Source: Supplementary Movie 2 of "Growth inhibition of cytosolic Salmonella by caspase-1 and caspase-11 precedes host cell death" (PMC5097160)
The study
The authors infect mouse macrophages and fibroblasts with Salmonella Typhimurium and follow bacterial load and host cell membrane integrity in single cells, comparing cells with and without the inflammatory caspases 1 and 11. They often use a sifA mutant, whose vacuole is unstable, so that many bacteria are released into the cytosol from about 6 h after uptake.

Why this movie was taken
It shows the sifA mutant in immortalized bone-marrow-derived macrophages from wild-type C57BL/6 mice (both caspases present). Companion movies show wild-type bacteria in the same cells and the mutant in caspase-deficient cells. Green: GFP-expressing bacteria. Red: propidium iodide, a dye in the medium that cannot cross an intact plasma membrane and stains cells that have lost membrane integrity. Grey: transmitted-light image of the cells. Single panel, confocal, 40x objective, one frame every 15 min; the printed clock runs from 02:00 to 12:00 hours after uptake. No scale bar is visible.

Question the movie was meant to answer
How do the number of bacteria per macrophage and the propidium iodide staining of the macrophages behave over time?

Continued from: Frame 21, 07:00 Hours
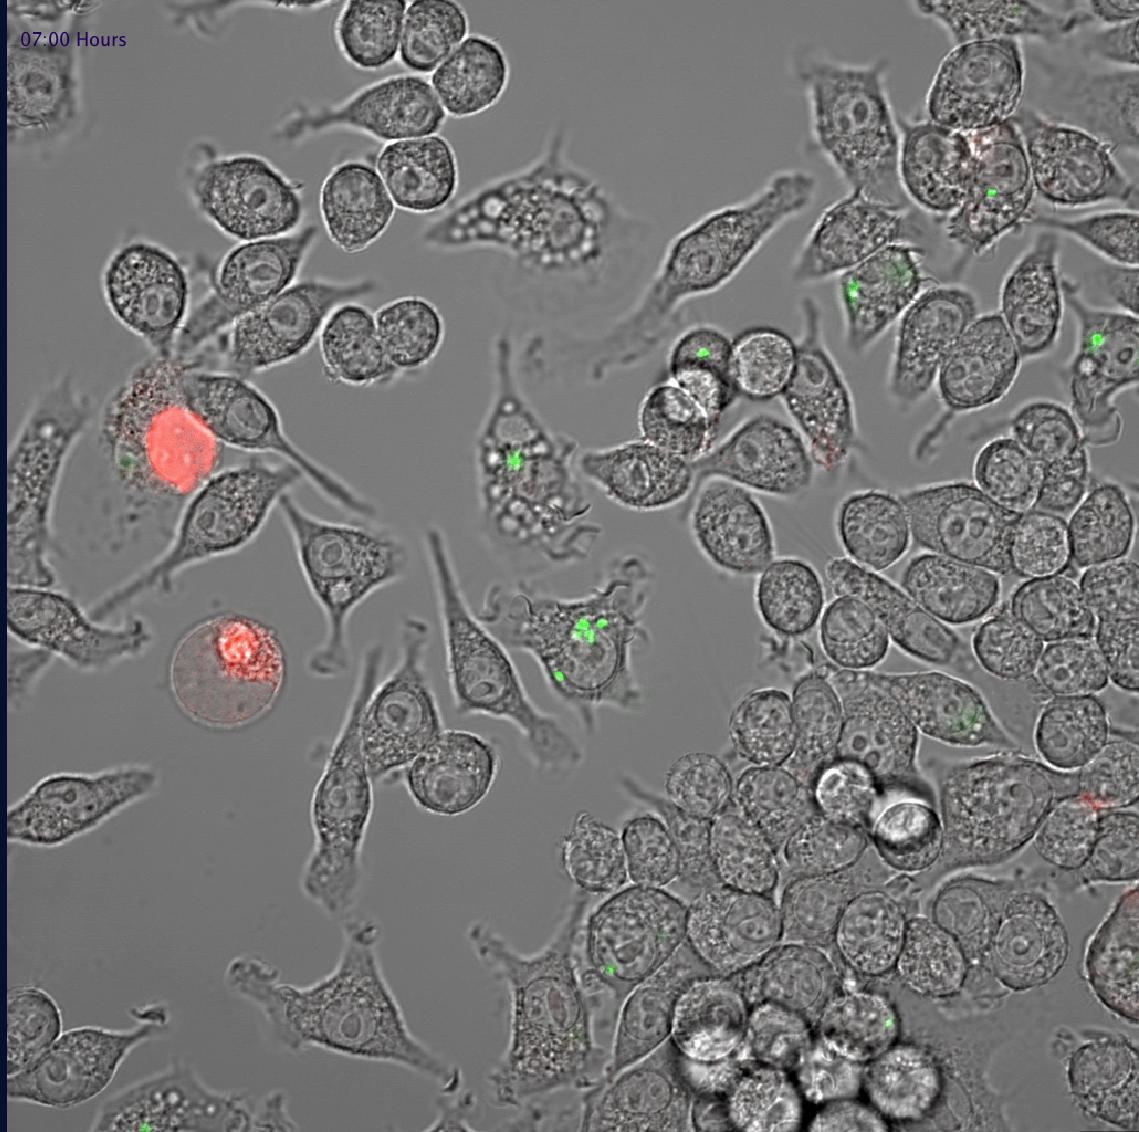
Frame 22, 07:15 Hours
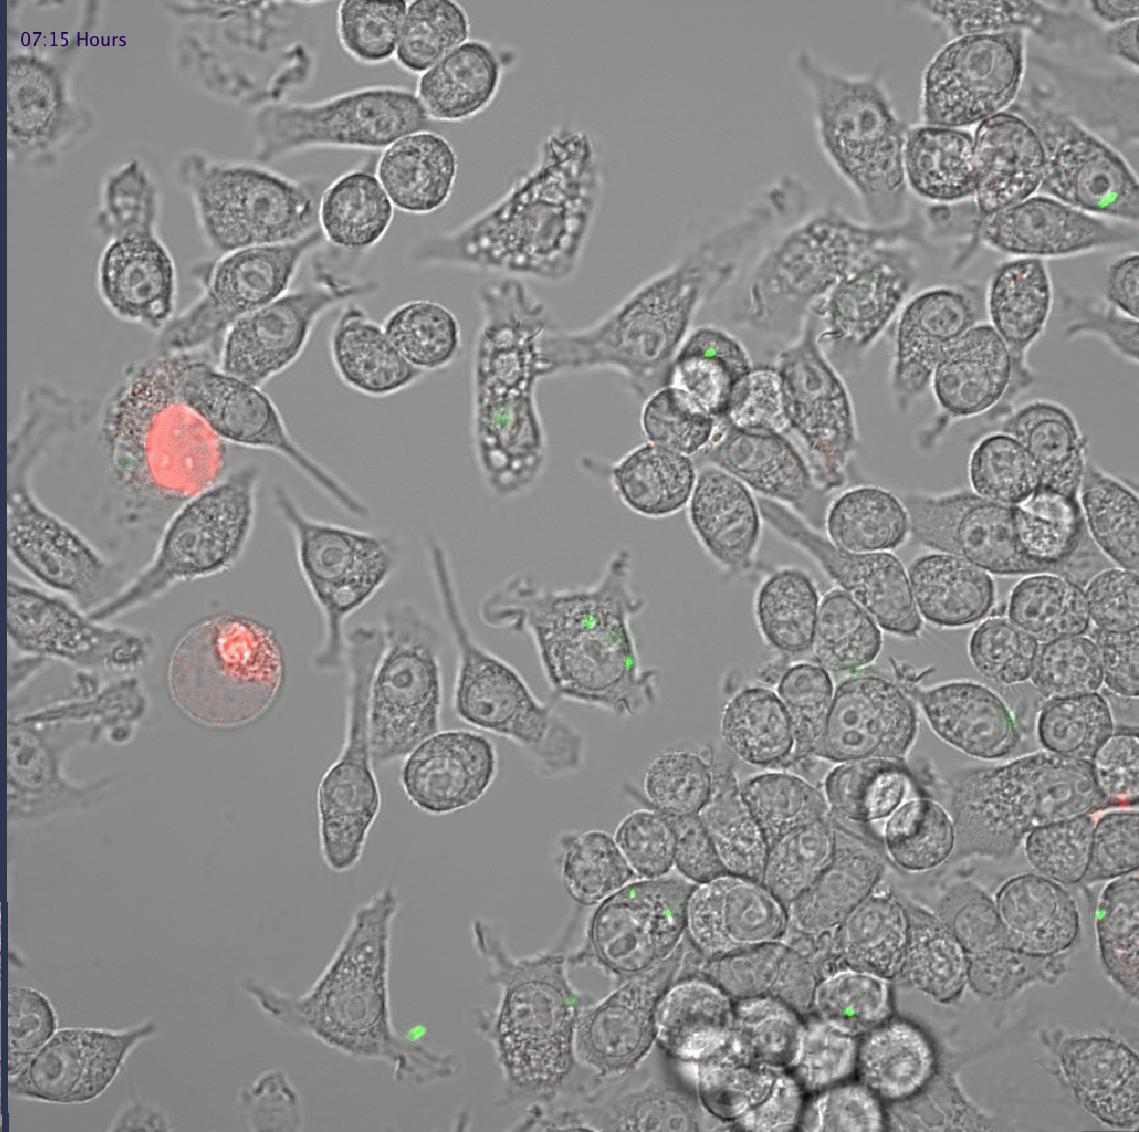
The infected macrophages still exclude propidium iodide in their nuclei, and their visible bacterial load does not rise. The multi-focus host keeps a ruffled margin, but its cluster of about five foci has become one bright focus, some faint signal and one focus at the edge. The 07:00 count is therefore weak evidence for replication: the bacteria have probably moved out of the thin section, though some killing is possible.

Near the upper-right corpse, the formerly crescent-bearing region loses its GFP as its macrophages flatten, while a spread neighbour now holds a bright rod-like pair, perhaps dividing or simply two adjacent bacteria. That host cannot be traced reliably. The corpse itself shows almost no dye, which could be clearance or a shift out of focus, and small dye-positive specks lie in or over a living neighbour, compatible with debris uptake.

The flattened corpse keeps changing long after lysis: its nucleus now covers about twice its 05:00 area while its dye thins out, which fits chromatin loosening and nuclear swelling.

A rod-shaped GFP signal also appears beside a lower-left macrophage's thin trailing edge. It may be extracellular, or carried within that process.

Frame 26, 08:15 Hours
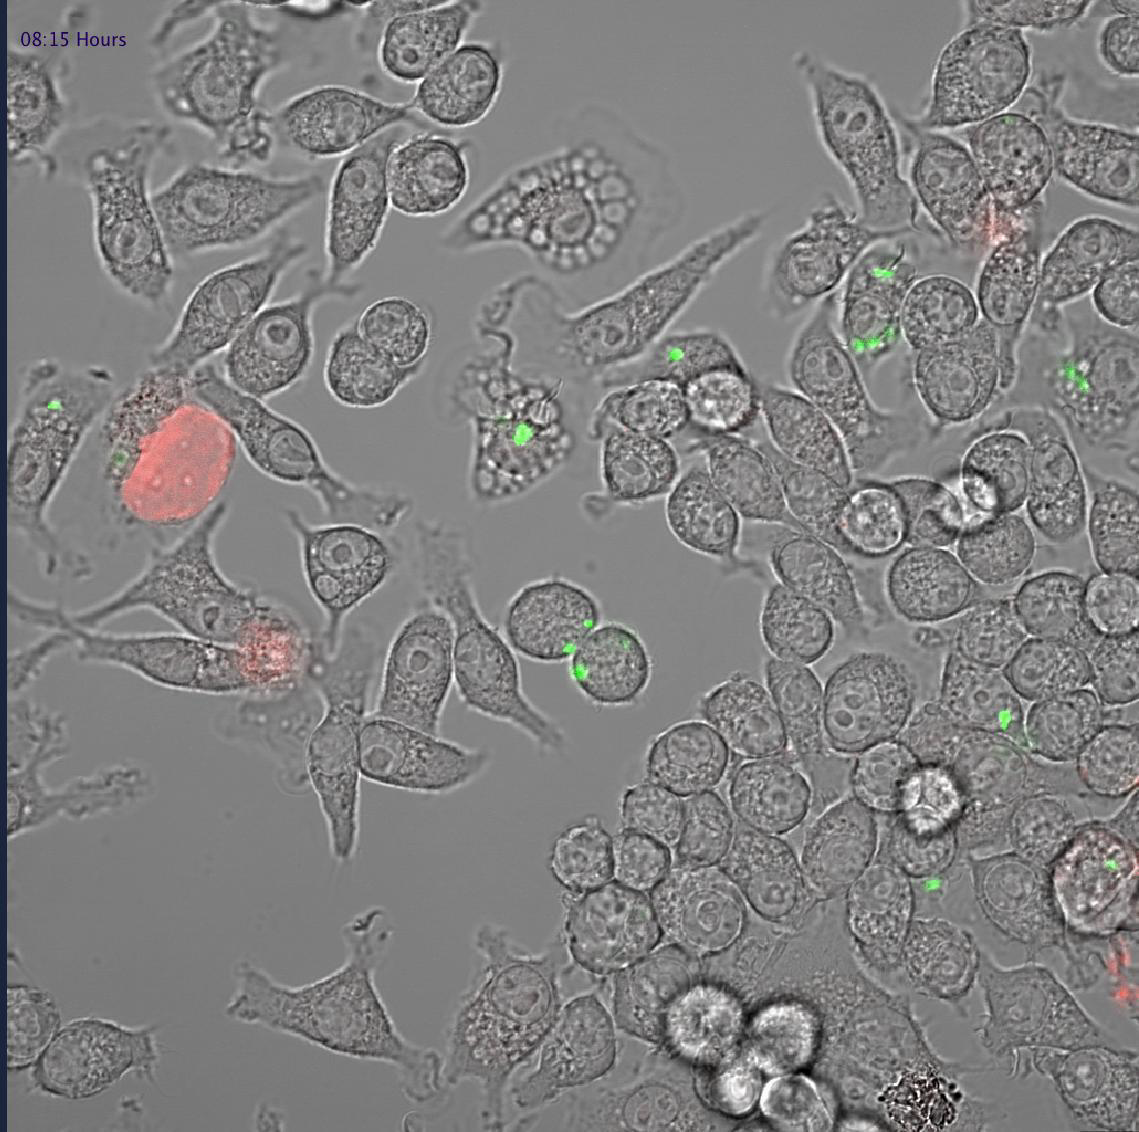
The infected macrophages are still dividing, even with several bacteria inside. The multi-focus host polarises, rounds into a sphere with foci around its edge by 08:00, then becomes two touching, dye-free daughters. Both hold bacteria, many near their contact, so division shares the load and may mask growth when counted per cell.

Some loads now look higher. The elongated vacuole-rich host's faint GFP becomes a bright, persistent cluster, and a host beside the upper-right group shows rods in a crescent. Cytosolic replication is probable, but focus still contributes; its equally vacuolated sister lacks visible GFP, so vacuolation does not itself report infection.

The ballooned corpse blurs and its dye dims after a macrophage presses into it. It still forms a rounded body at that cell's tip, so it may be pushed out of the section, collapsing or starting to be engulfed. The flattened corpse's nucleus now covers more than three times its 05:00 area while its dye per area falls, fitting chromatin loosening.

At the right edge, the infected cell rounds up with both granular and weak diffuse dye: debris on or inside it, or membrane damage. Dye returns between the upper-right cells, near where the earlier corpse faded, so it is probably that corpse coming back into view.

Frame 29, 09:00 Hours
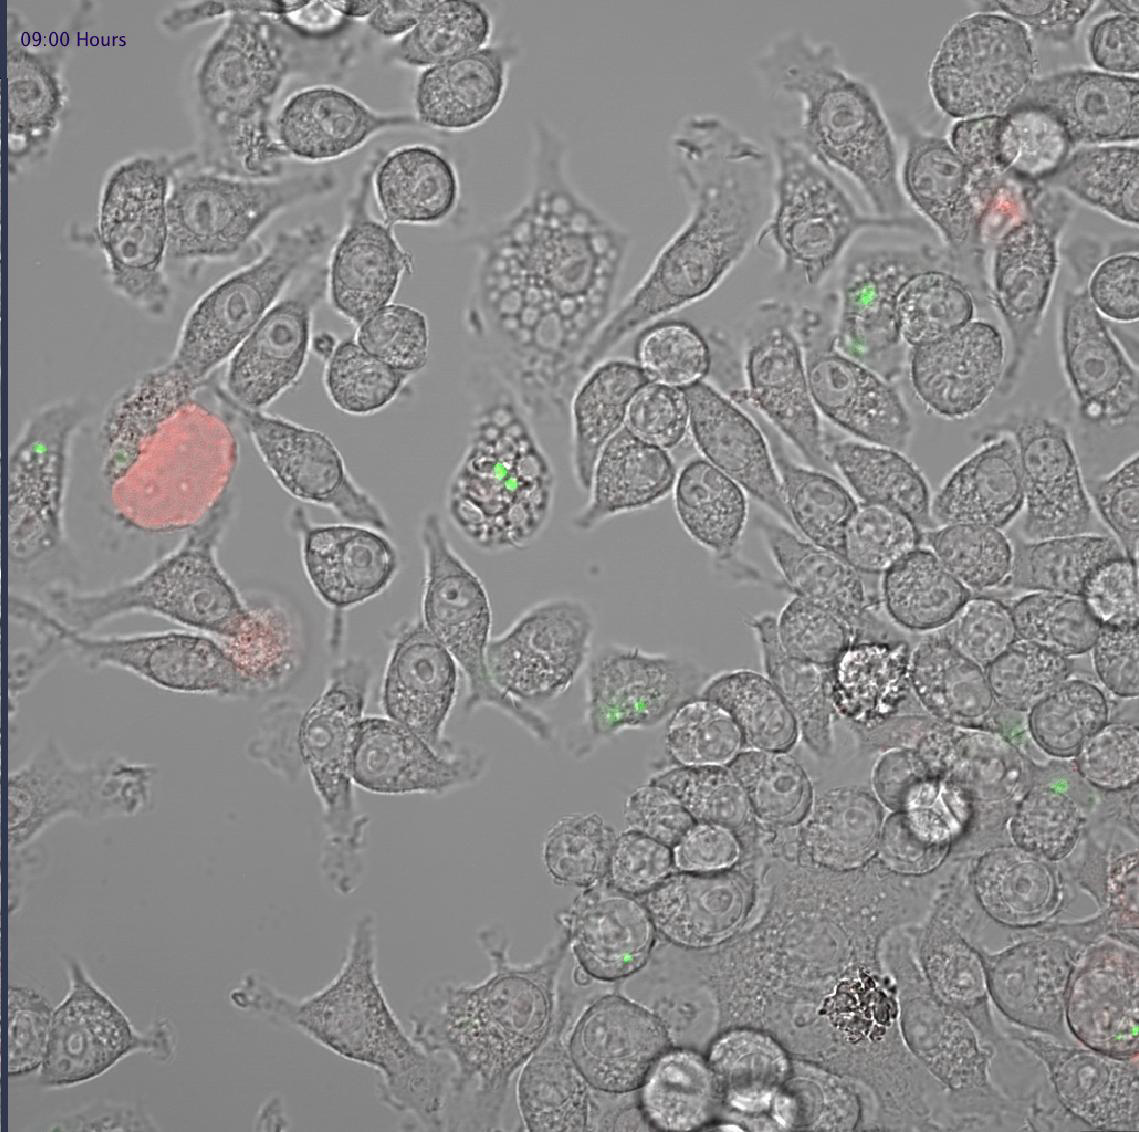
One macrophage has probably entered apoptosis rather than lysis. In the crowded lower-right group, a large cell with no visible bacteria is replaced at the same place by a violently blebbing one at 08:30, which condenses by 08:45 into a compact, granular body without propidium iodide. Early pyroptotic blebbing could look similar, but this body remains dye-free at 09:00. An older, similar body lies over or inside a very flat macrophage, compatible with engulfment.

Infected macrophages still show no new lytic death. The multi-focus host's daughters separate and spread; foci remain clear in only one, although the other held a bright focus at 08:45, so defocus is likely. The elongated vacuole-rich host compacts, and its cluster resolves into two bright foci, compatible with growth or separation. The upper-right host's crescent becomes one cluster plus blurred GFP, so the load is not rising uniformly.

The right-edge host re-spreads with granular dye plus a weak diffuse signal, and it lies beside a bright, net-like smear of dye-positive debris at 08:30 and 08:45. Attached or internalised debris fits the granules, but slow leakage could explain the diffuse part. The dye between the upper-right cells comes and goes, as expected of a corpse moving through the section.

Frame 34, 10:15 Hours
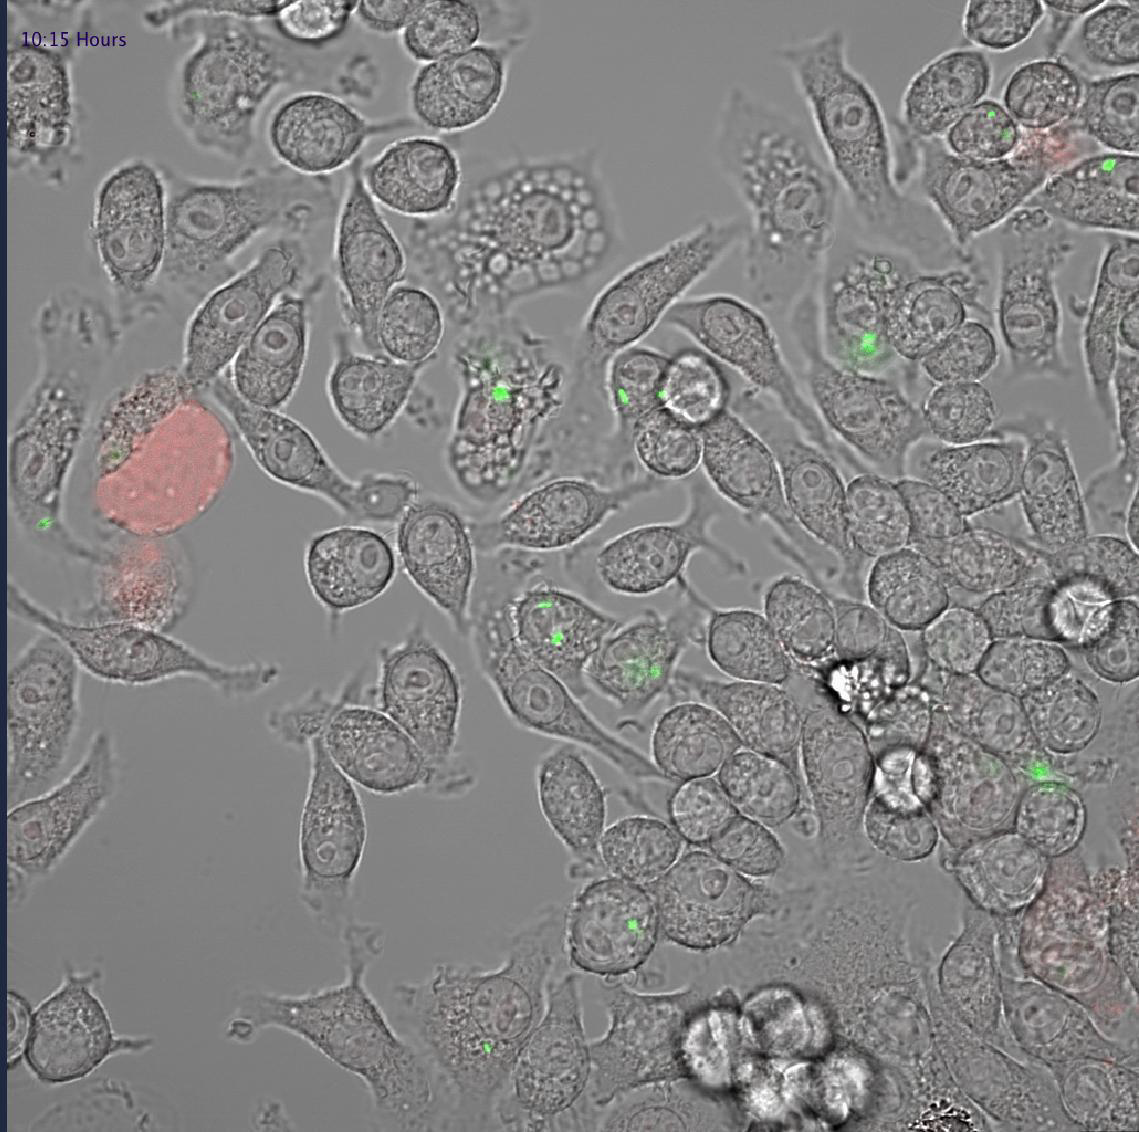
The infected macrophages go on containing small bacterial populations without clear lysis, well past the expected escape time. One multi-focus daughter rounds around a bright cluster at 09:15, then flattens into scattered foci; its sister regains bright foci from 09:30, confirming that its 09:00 loss was mainly defocus. The vacuole-rich host spreads its bacteria among several foci by 10:00, then shows one bright focus plus haze. There is no runaway growth. Bacterial restriction may therefore be operating inside intact cells, but only the caspase-deficient comparison can show whether caspases cause it.

The right-edge host remains doubtful: weak diffuse dye covers the cell as well as its granules, without a bright nucleus, so slow leakage or overlying debris are both possible.

The dye between the upper-right cells is a compact, bright spot at 09:15, vanishes by 09:45 and returns faintly at 10:15. That on-and-off behaviour suits an old corpse moving through the section.

The lower-right apoptotic-looking body fragments among its neighbours, still largely dye-free. The older one moves with the flat macrophage, supporting attachment or engulfment. The ballooned corpse is left behind, still rounded, as the macrophage that pressed on it withdraws, so it was not engulfed.

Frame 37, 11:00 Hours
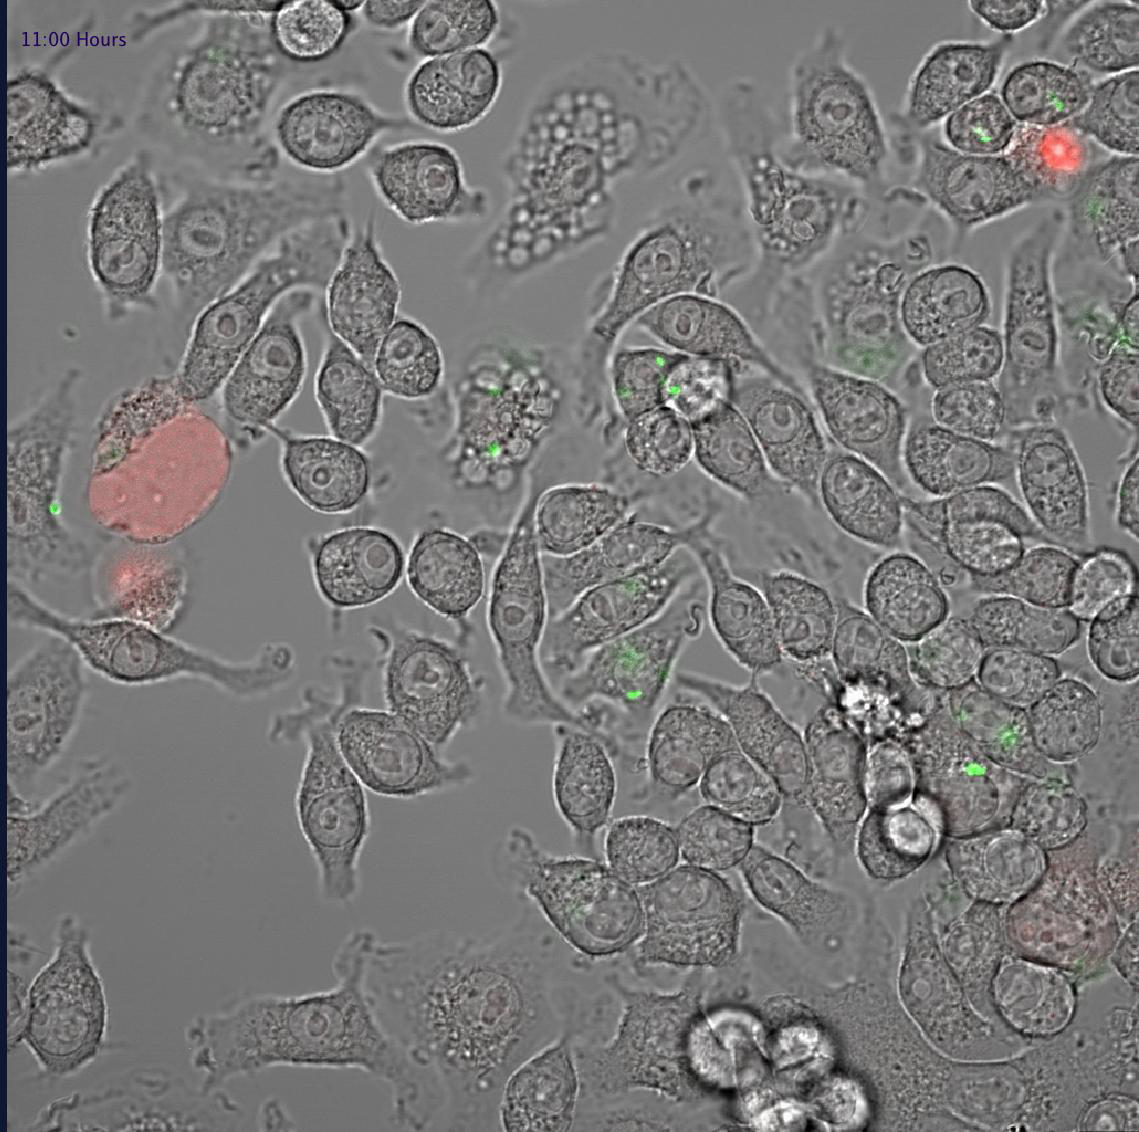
Infected macrophages still keep their bacteria at low, uneven numbers, and no host with visible GFP clearly lyses. The dye between the upper-right cells, faint at 10:15 and 10:30, becomes a compact, bright spot again by 10:45 and persists at 11:00. A similar spot stood among these cells at 09:15, so this is probably the exposed, condensed DNA of the same old corpse returning to focus rather than a fresh lysis. Infected cells beside it exclude the dye.

Bacterial load does not rise uniformly. The multi-focus daughters elongate and keep a few foci plus haze, and the vacuole-rich host nearly loses its GFP at 10:45 before two foci return, which shows focal movement rather than killing. In the lower-right group, foci end up beside a flat macrophage's nucleus and in a neighbour, whereas a spread host lower down loses its focus from 10:30, so bacterial loss is possible there. A far-right cell shows scattered rods, compatible with replication or entry into view.

The right-edge host's weak diffuse dye persists and now shows small patches in its nucleus from 10:30. Propidium iodide reaching nuclear DNA or nucleolar RNA favours a slow leak, though staining remains far below that of the lysed cells.

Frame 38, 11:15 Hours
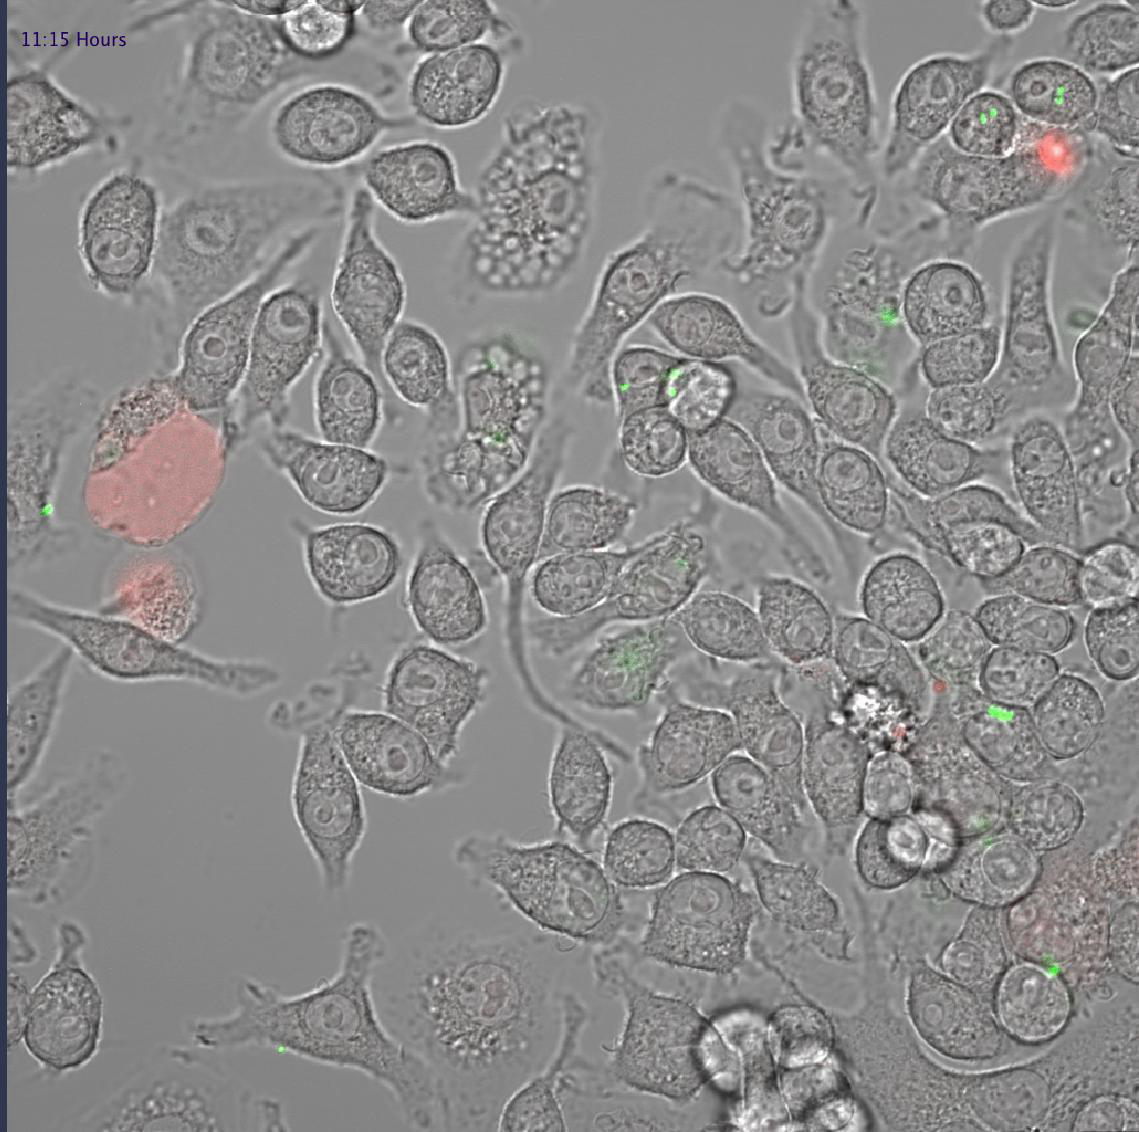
The infected macrophages still show no new lytic death, and their bacteria mainly shift in and out of view. In the lower-right group, the flat macrophage loses the bright focus beside its nucleus while its neighbour's blurred GFP becomes a sharp, rod-like cluster. Both changes fit movement through the thin section; neither a sudden kill nor 15 minutes of growth explains them well. The lower multi-focus daughter loses its bright focus but keeps haze, and the far-right cell's rods disappear as the cells there rearrange. The two infected cells beside the compact upper-right dye spot exclude the dye, and their clusters now resolve into small separate foci, so separation or limited division is possible.

The apoptotic-looking body in this lower-right group, the one that blebbed at 08:30, or debris lying on it, gains a small dye-positive spot, and another appears nearby. This could be late permeabilisation of apoptotic remnants (secondary necrosis), nearly three hours after blebbing. The right-edge cell's weak diffuse dye persists with slightly stronger nuclear patches, and a GFP focus sharpens at its border with a rounded neighbour, so ownership is uncertain.

